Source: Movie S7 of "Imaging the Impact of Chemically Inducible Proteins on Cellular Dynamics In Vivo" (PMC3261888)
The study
The authors combine a drug-tunable protein tag with long intravital confocal imaging of human tumour cells in shell-less chick embryos. A protein fused to the FKBP destabilization domain (DD) is made constantly but sent for degradation unless the small molecule Shield-1 is present.

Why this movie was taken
Human MDA-MB-231-luc-D3H2LN breast cancer cells carrying E-cadherin-zsGreen-DD were injected intravenously and left five days to form micrometastases in the chorioallantoic membrane. Shield-1 was then given once intravenously (estimated final 0.5 µM). This movie covers the later period, when Shield-1 is expected to be running out; Movie S6 covers the earlier one. Left panel: E-cadherin-zsGreen-DD (green). Right panel: the same field with tdTomato, which fills the tumour cell cytoplasm (shown yellow-orange). Frames are 15 min apart; the printed clock runs from 12:00 to 28:30 h. Scale bar 25 µm. Methods warn that signal can saturate after 12 h. Whether this is a single plane or a projection is not stated for the movie; the matching figure uses single planes.

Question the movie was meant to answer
Do the amount and location of tagged E-cadherin, and the shape and arrangement of the tumour cells, change during this later period, and if so how and when?

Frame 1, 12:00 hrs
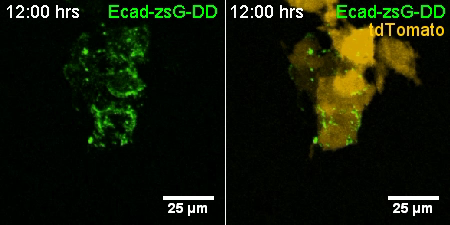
A small cluster of human breast cancer cells, a micrometastasis in the chick chorioallantoic membrane, is holding a substantial pool of tagged E-cadherin 12 h into the imaging clock. MDA-MB-231 cells are known to be mesenchymal-like and to make little or no E-cadherin of their own, so the fusion supplies an adhesion receptor they normally lack. E-cadherin normally travels through the secretory pathway to the surface, binds E-cadherin on neighbours, links to actin through catenins, and is continually endocytosed and then recycled or degraded. Shield-1 binds the DD and spares the fusion from proteasomal destruction. As the drug clears, new copies should be destroyed, and the movie tests whether the existing pool fades and cells loosen.

E-cadherin now outlines much of the lowest cell in a broken, beaded rim and forms an arc beneath the cell above it, consistent with surface or contact-site protein. Scattered puncta elsewhere are probably vesicles, although tetramer-forming zsGreen could also promote clustering. Levels vary: the elongated cell on the flank is filled with tdTomato but shows almost no E-cadherin, perhaps from weak expression or its focal position. The tdTomato-filled bodies are mostly packed together, but one frame cannot show whether E-cadherin holds them there.

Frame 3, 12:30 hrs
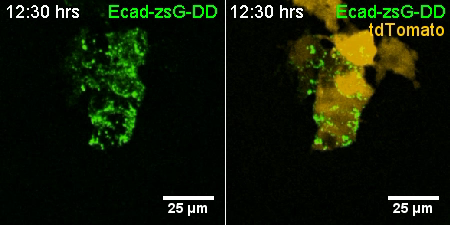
The tumour cells are not yet losing E-cadherin. Over this half hour the tagged signal rises by roughly half, most of it within the first 15 min, and it does so in the lowest cell and the cells above together. Enough Shield-1 may remain to protect new copies, or fusion stabilised earlier may still be moving through the secretory pathway. But so quick a rise in every E-cadherin-bearing cell at once is more likely a small focal shift bringing membrane and vesicles into view than new synthesis. tdTomato does not brighten in parallel, which argues only against a gain change shared by both channels.

E-cadherin also changes its arrangement. The lowest cell's beaded rim is clearest at 12:15, then breaks into coarser clumps along its sides and base by 12:30. Receptors may be clustering at the surface or collecting in endosomes; without a membrane or endosome marker, these cannot be separated.

The cluster stays packed, while the flank cell, still nearly without E-cadherin, appears to shorten its downward process, so its edge may be remodelling without visible tagged receptor.

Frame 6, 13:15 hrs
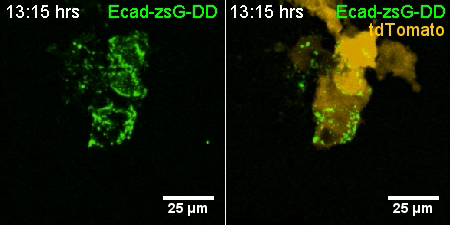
The tumour cells are keeping E-cadherin at their borders while some of the other signal thins. In the lowest cell, the coarse clumps give way by 13:00 to a beaded band along one side, and a line sharpens where it meets the cell above. The next cell up also shows a clearer rim. Receptors engaged with a neighbour are generally lost more slowly than unengaged ones, so contacts may be sparing them, but much of the band faces no visible tumour cell. A slight focal shift could also sharpen the rims.

The haze over the upper cells weakens, so the rise at 12:30 has not continued. Beside the cluster, the lower of two dim neighbours loses more than half of its tdTomato since 12:00, yet its E-cadherin puncta remain. That cell is probably leaving the focal plane or breaking down; selective receptor loss would do the opposite. Near the base of the lowest cell, a round space about 6 µm wide excludes tdTomato, perhaps a large vacuole.

The E-cadherin-poor flank cell extends a thin process by 12:45 and largely withdraws it by 13:15. Its earlier shortening was therefore probably part of repeated protrusion and retraction, while the cluster stays packed.

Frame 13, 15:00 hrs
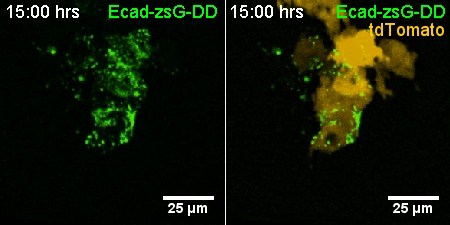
The tumour cells are redistributing E-cadherin more than losing it. The contact between the lowest cell and the one above briefly carries a nearly continuous line at 13:30-13:45, then breaks into dashes and puncta from 14:00. Meanwhile the beaded band on the lowest cell's side merges into a denser streak by 14:45. Receptors may be leaving the contact by endocytosis while others cluster along the side, but tilt or a focal shift could also fragment a line. The next cell's rim blurs into speckles too, so the contact-sparing I suggested earlier is not holding up here. Overall signal falls little, so Shield-1 loss is not yet obvious.

Beyond the dim cells, E-cadherin puncta with almost no tdTomato appear from 13:30, are strongest around 14:30 and dwindle by 15:00. They may lie on a dim cell whose body is out of focus, or be membrane fragments shed by it.

The E-cadherin-poor flank cell withdraws its outer tail and, from 13:45, apparently grows a process on its inner side that lengthens and persists for over an hour, unlike the earlier transient one. The lowest cell's base also extends into a thin tip by 15:00. Edges are motile, yet no cell body in the packed cluster has left it.

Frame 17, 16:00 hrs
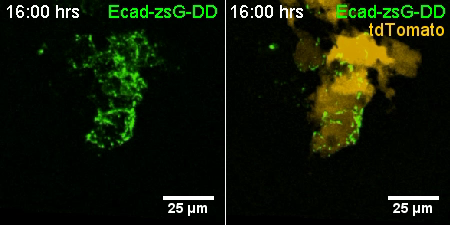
The tumour cells keep their E-cadherin and rebuild part of its contact pattern. Where the lowest cell meets the one above, the dashes rejoin into a longer line by 15:30 and again at 16:00, while the dense side band persists throughout. The fragmentation I described at 15:00 was therefore not lasting loss from the contact; receptor turnover or a focal change could explain its coming and going. The dim round cell's puncta gather into an arc facing the cluster at 15:15 and trace part of its rim by 16:00, perhaps through surface clustering. Beyond it, the lower dim neighbour has lost nearly all its tdTomato and its E-cadherin puncta are few, so that cell has left the plane or broken down.

The brightest tdTomato cell spreads sideways, extending blunt processes on both flanks, and a gap widens beneath one side of it. The lowest cell keeps its thin basal tip to 15:45; at 16:00 the tip becomes faint in the same image in which the tdTomato-free void fades, so a focal shift may hide it. The flank cell's inner process persists and rounds into a knob. The cells are remodelling within the cluster, not dispersing, with no clear sign of Shield-1 depletion.

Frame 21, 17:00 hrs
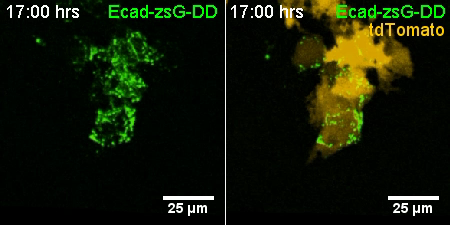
The lowest tumour cell is pushing out its basal protrusion without losing its E-cadherin. From 16:15 its base tapers again into a tip at the same corner, so the one that faded at 16:00 had probably not been fully withdrawn. It is longest at 16:45-17:00, about 2-3 µm beyond its 16:15 reach, and carries tdTomato cytoplasm but little tagged receptor; a bright E-cadherin clump stays where the tip leaves the cell body. Actin-driven extension probably does not need E-cadherin there, while receptor remains clustered behind it.

At the contact with the cell above, E-cadherin forms a nearly continuous arc at 16:15-16:30, then breaks into beads by 17:00, while the side band persists. This repeats the earlier cycle, so it fits receptor turnover or focal drift better than steady drug-dependent loss. The dim round cell's beaded rim also sharpens around 16:30, then becomes patchier.

The flank cell withdraws its knobbed process by 16:15, leaving a stub, so that longer-lived process was also temporary. The cluster remains together, with no sustained fall in E-cadherin.

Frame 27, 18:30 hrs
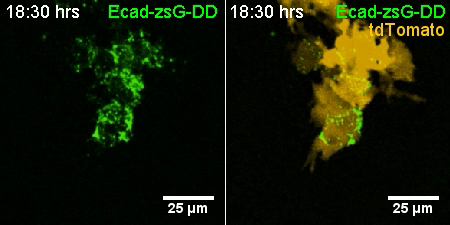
The tumour cells are extending new processes while still retaining E-cadherin, so protrusion here does not wait for receptor loss. A thin process, apparently from the flank cell, appears by 17:30, reaches well beyond the cluster by 18:00 and persists. The lowest cell keeps its basal tip, which lengthens and forks by 18:30. Both carry tdTomato but almost no E-cadherin, consistent with actin-driven extension from edges lacking stable cadherin clusters.

E-cadherin instead concentrates in the lowest cell's side band and basal corners, where one clump enlarges around 17:30-17:45 and remains. In the cell above, receptor gathers into rounded, closely packed spots by 18:00, perhaps endosomes or surface clusters. The dim round cell shows a dense patch facing the brightest cell at 17:15-17:30, but this breaks into scattered puncta by 17:45, so any contact-site accumulation was short-lived.

Signal over the upper cells thins by almost a fifth around 18:00-18:15, then recovers about half of that, so Shield-1 depletion is still not evident. At 18:30 the lowest cell's tdTomato steps up by about a third in one interval while its neighbours barely change, so that cell probably thickened or moved within the focal plane. No cell body leaves the cluster.

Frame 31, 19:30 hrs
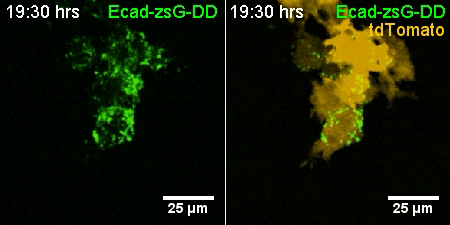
The lowest tumour cell is rearranging its E-cadherin rather than losing it. At 18:30 a dashed row crosses its upper body. By 18:45 receptor appears nearer the cells above, and by 19:00 an arc follows that border, then persists in broken form to 19:30. The contact has probably been reshaped, with receptor clustering along the new interface, though a small focal shift across overlapping cells could also move the line. The side band remains, but it and one large basal clump split into smaller spots by 19:30, perhaps through cluster turnover or endocytosis.

The brightest cell withdraws its blunt arm from the dim round cell between 19:00 and 19:30. That round cell keeps its puncta, several on the facing side, so retraction does not visibly clear receptor there. The flank cell's long process dims and shortens at 18:45, then remains as a shorter, branched remnant, while the basal fork thins. Protrusions are again being trimmed back, the cell bodies stay together, and no sustained E-cadherin decline is evident.

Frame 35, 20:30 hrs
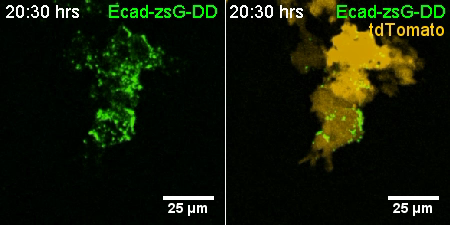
The lowest tumour cell is sorting its E-cadherin into fewer, denser domains. The spots at 19:30 regroup by 20:00 into a thick side band, a patch near the border with the cell above and a clump at the root of the basal process. All three are still present at 20:30, the border patch in a looser form. Lateral clustering or endosomal recycling could do this, and the band's recovery shows its earlier splitting was not loss. The basal fork lengthens its prongs, still nearly free of tagged receptor.

The flank cell briefly puts out its thin process again at 19:45, loses it by 20:00, then blunts and becomes lobed, so actin remodelling continues there with little E-cadherin.

In the overlay at 20:30, E-cadherin looks sparser almost everywhere and the dim round cell loses both puncta and tdTomato, while the separate E-cadherin panel shows no matching drop. A momentary focal or intensity dip is therefore likelier than degradation, although the brightest cell's receptor rim does look sharper. Shield-1 depletion is still not evident, and the cell bodies remain clustered.

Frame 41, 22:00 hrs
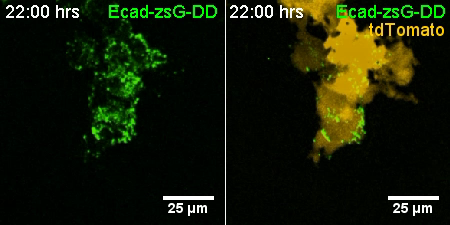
The tumour cells are still remodelling their contacts without losing the E-cadherin pool. A tdTomato-rich lobe appears over the top of the lowest cell at 20:45. By 21:30 a short neck seems to join it to the brighter cell above, and the lobe persists to 22:00, so that cell has probably pushed a process onto its neighbour. E-cadherin flanks the lobe rather than ringing it, so nothing shows that receptor recruitment drives this overlap.

The lowest cell keeps its basal E-cadherin clump, which condenses into a dense streak by 21:30, while its side band becomes more broken by 22:00. Its basal fork withdraws to one short tip between 21:30 and 22:00 (the 21:45 image appears to duplicate 21:30), and a few receptor puncta now lie near that tip. Meanwhile the flank cell, still poor in E-cadherin, extends a thin new process outward.

The dim round cell's puncta return by 20:45, supporting a focal shift behind their earlier drop. Shield-1 depletion remains undetectable here.

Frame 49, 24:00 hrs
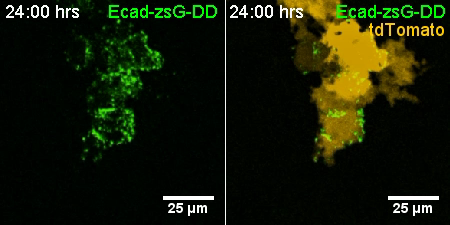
The lowest tumour cell is consolidating E-cadherin at its borders. Scattered receptor in its upper part assembles into a transverse row by 22:30, which persists to 24:00 and, with the side band, frames a clearer cell interior. The tdTomato-rich lobe over this cell fades at 22:30 and is gone by 23:00, so that overlap was short-lived or left the focal plane. Receptor probably clustered along a re-established interface as the lobe withdrew, though refocusing onto that border could look similar.

The basal process splays into several prongs by 22:30, then narrows to a blunter tip by 24:00 with puncta along its edge, while the nearby E-cadherin streak breaks up. The flank cell grows spiky, branched processes, still with little receptor. In the dim round cell, puncta gather toward the brightest cell by 23:30, perhaps at a contact.

Upper-cell E-cadherin drops by about a quarter at 23:00 and then almost fully recovers, so that dip is not degradation. The lowest cell's signal ends about a fifth below its 22:30 level without its tdTomato dimming; this could be early loss, but it is not steady (23:30 is higher than 23:00). Both panels repeat every second image here, so timing is good to half an hour. The cell bodies stay together.

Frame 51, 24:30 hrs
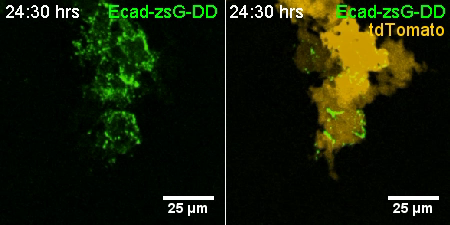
The lowest tumour cell is extending its basal process again. The blunt base at 24:00 has grown a thin, knob-tipped process roughly 7 µm further out by 24:30, still nearly free of tagged receptor, probably by actin-driven protrusion. The flank cell pulls in its lower spiky branches, becoming more compact but keeping an outward tip. The 24:15 image repeats 24:00, so the pace is unresolved.

In the E-cadherin panel, the signal over the upper cells jumps by about half, with a dense curved patch beneath the brightest cell and more haze and puncta above it, while the lowest cell loses its transverse row and basal streak to a dimmer beaded ring. These changes should not be read as receptor synthesis or loss. The overlay printed with the same time still shows the old row, streak and outlines, so the two panels no longer show the same image, and the E-cadherin panel has probably moved to another focal level. The E-cadherin-poor gap that opens above the lowest cell in that panel therefore cannot be judged against the tdTomato beside it, where the cells remain continuous, and is not evidence of detachment.

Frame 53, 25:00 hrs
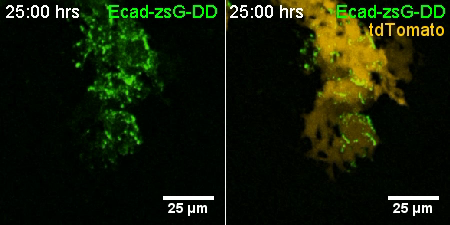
The tumour cells still hold their E-cadherin at 25:00, about as much as the E-cadherin panel showed at 24:30, so Shield-1 depletion is not evident. The 24:45 image repeats 24:30, so the timing within this half hour is unresolved. In the lowest cell, receptor outlines a rounded body but is more speckled inside, while the cells above carry coarser puncta and a denser line where the brightest cell meets the one below, probably a contact.

tdTomato now jumps to the view that the E-cadherin panel had already reached at 24:30: the brightest cell dims and looks perforated, and the dim round cell nearly vanishes although its puncta remain. One change of focal level, reaching the two panels at different printed times, explains this better than simultaneous remodelling, so amounts before and after it cannot be compared directly. This level shows a lacy, E-cadherin-poor sheet beside the rounded cell, ending in short spikes where the knobbed process was. The basal processes I assigned to the lowest cell may therefore belong to this sheet, perhaps a separate spread cell. A branched process on the flank side now ends in a bright tip, but it too may have come into focus.

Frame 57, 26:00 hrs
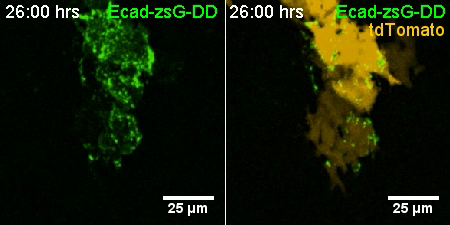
The tumour cells are tightening their arrangement and still show no loss of E-cadherin. By 26:00 the cell above the lowest one has changed from a broad band into a wedge whose tip nearly meets it, narrowing the E-cadherin-poor gap. Receptor follows the wedge's edge without forming a continuous line, so any new contact is not yet a mature junction. The brightest cell also looks brighter and less perforated in tdTomato, so refocusing probably contributes.

E-cadherin concentrates into a dense patch on the brightest cell's flank side, beside the dim neighbour, as the branched process there shortens to one spike. Receptor may be clustering at a contact as the protrusion withdraws. The lowest cell's inner streaks break into puncta by 25:30, but its rim persists. The lacy sheet sends out a forked process with a receptor punctum near its root, supporting my reassignment of basal processes to it.

The 25:15 and 25:45 images appear to repeat their predecessors, leaving the pace unresolved.

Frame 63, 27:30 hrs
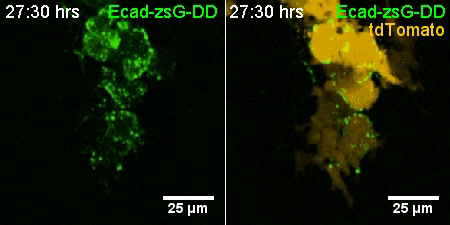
The upper tumour cells are rounding up and gathering E-cadherin where they meet. What I called the brightest cell resolves from 26:30 into two apposed bodies, so it was probably at least two cells. A dense receptor patch appears between them and persists to 27:30, while the flank-side patch shrinks by 27:00. The two bodies differ: the one nearer the flank clears to a beaded rim, but its partner stays filled with E-cadherin signal, either receptor spread over its surface or held inside it. Surface receptor may be clustering at this contact, though refocusing could also expose the boundary.

The wedge cell gains a beaded E-cadherin line along its edge facing the lacy sheet by 26:30, which persists. Its tip comes closer to the lowest cell, whose receptor forms a cap beneath it by 27:30, suggesting a developing but still patchy contact.

Protrusions remain active: the flank process forks at 26:30, then becomes one tapered arm by 27:00, and the sheet's basal process lengthens, both largely without receptor. The lowest cell is slightly dimmer than at 26:00 and its side puncta thin by 27:30, but the pool elsewhere persists, so Shield-1 depletion remains unproven. Repeated images limit timing to half-hour steps.

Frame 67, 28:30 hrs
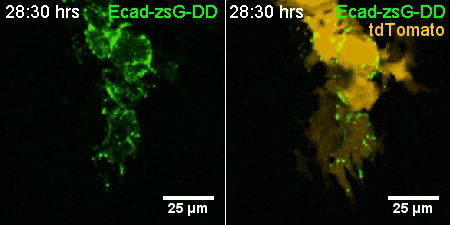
The tumour cells end the movie with E-cadherin drawn into contact-like lines rather than cleared. By 28:00 the patch between the two upper bodies has become a band along their interface, which persists to 28:30. The wedge's beaded edge facing the sheet joins into a line, then shortens and thickens, while a thin receptor line also marks the lowest cell's border with the sheet. Binding across these contacts probably stabilises receptor, though refocusing could sharpen the borders. The wedge rounds its tip by 28:30 and leaves a dark gap, so the contact I suggested with the lowest cell has not matured.

Protrusion continues: the flank arm becomes ragged, then condenses into a bright lobe, and the sheet's basal process splits into prongs, now with E-cadherin puncta along them and near a tip.

Across this movie, receptor over the whole cluster changed place and clustering more than amount. The lowest cell is the exception: its signal is about a third below its 22:30 level, but much of that drop came with the change of view at 24:30 and it does not fall further. Edges also went from mostly smooth to spread and pronged, which is the shape expected if adhesion weakens, without proving it. Residual Shield-1 or long-lived receptor could explain the persistence; in medaka, DD-tagged YFP took up to 48 h to return to baseline after withdrawal (PMC4493054).

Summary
MDA-MB-231 cells normally silence E-cadherin (PMC2907333), so here the DD fusion supplies an adhesion receptor. Shield-1 spares it from degradation; as the drug clears, new copies should be destroyed while existing receptor is lost more slowly. Over 16.5 h the micrometastasis kept a visible pool and rearranged it. From 12:00 to 16:00, receptor formed beaded rims, puncta and a side band in the lowest cell, and its contact line with the cell above broke and re-formed; a dim E-cadherin-bearing neighbour faded out, leaving scattered puncta. From 16:15 to 24:30, E-cadherin-poor processes repeatedly extended and withdrew and the outline became pronged, while the side band and basal clumps split and regrouped. A change of view, printed at 24:30 in the E-cadherin panel and 25:00 in the overlay, then revealed a lacy, spread cell beside the lowest one, so basal processes earlier credited to the lowest cell may belong to it. From 26:30 to 28:30, receptor gathered along the interface between two upper bodies and the edge facing the sheet. No cell body in the packed cluster was seen to migrate away.

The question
The movie answers this partly. Location changes: receptor goes from beaded rims and scattered puncta (12:00, 16:00) to denser domains (20:30) and more contact-like lines (28:30). Shape changes too: the base is mostly smooth until about 16:00, pronged from 18:30, and by 28:30 rounded upper bodies sit beside a spread, pronged sheet. In the induction movie of this colony (S6), basal protrusions at 2-6 h had smoothed away by 8-11 h, so the pronged shape is returning here. That direction fits the low-dose colony (S5), which has few receptor puncta and long branched processes, and not the 1.0 µM colony (S4), which stays compact to 41 h.

The amount over the whole cluster shows no sustained fall: after a dim first image it stays roughly level, with dips at 18:00 and 23:00 that recover. The lowest cell ends about a third below its 22:30 level; about a fifth was lost by 24:00, before the change of view, and the rest cannot be separated from it. Loss as Shield-1 runs out is therefore suggested only locally and not shown. DD-tagged protein can take up to 48 h to clear after withdrawal in medaka (PMC4493054), so persistence here is not surprising. Limits are focal shifts, E-cadherin images that repeat in pairs from 12:30 (the overlay from 21:30), possible detector saturation, and no untreated control for this colony.

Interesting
1. Protrusions extend largely without visible E-cadherin while receptor clusters remain at the cell body (17:00, 20:30, 24:30). Restored E-cadherin may not suppress actin-driven protrusion; in culture it reduced migration of these cells but did not fully reverse their mesenchymal phenotype (PMC2656544). I am fairly confident of the pattern, less of its cause. Image an actin reporter in z-stacks, with and without Shield-1.

2. The lowest cell's contact line and side band break up and re-form over one to two hours. Clustering and endocytic recycling could explain this, but so could focal drift; confidence is low to moderate. Photoconvertible E-cadherin, a membrane marker and endocytosis inhibition would separate these.

3. Late receptor lines lie between the two upper bodies and beside the sheet (27:30–28:30), while puncta enter the sheet's prongs. Binding may protect receptor at contacts, and puncta might mark nascent adhesions or vesicles. Shape may also revert before total receptor falls, if receptor becomes confined to a few contacts. Confidence is low. Compare receptor lifetime at contacts and free edges after Shield-1 washout, using adhesion-blocking mutants, catenin staining and endosome markers.

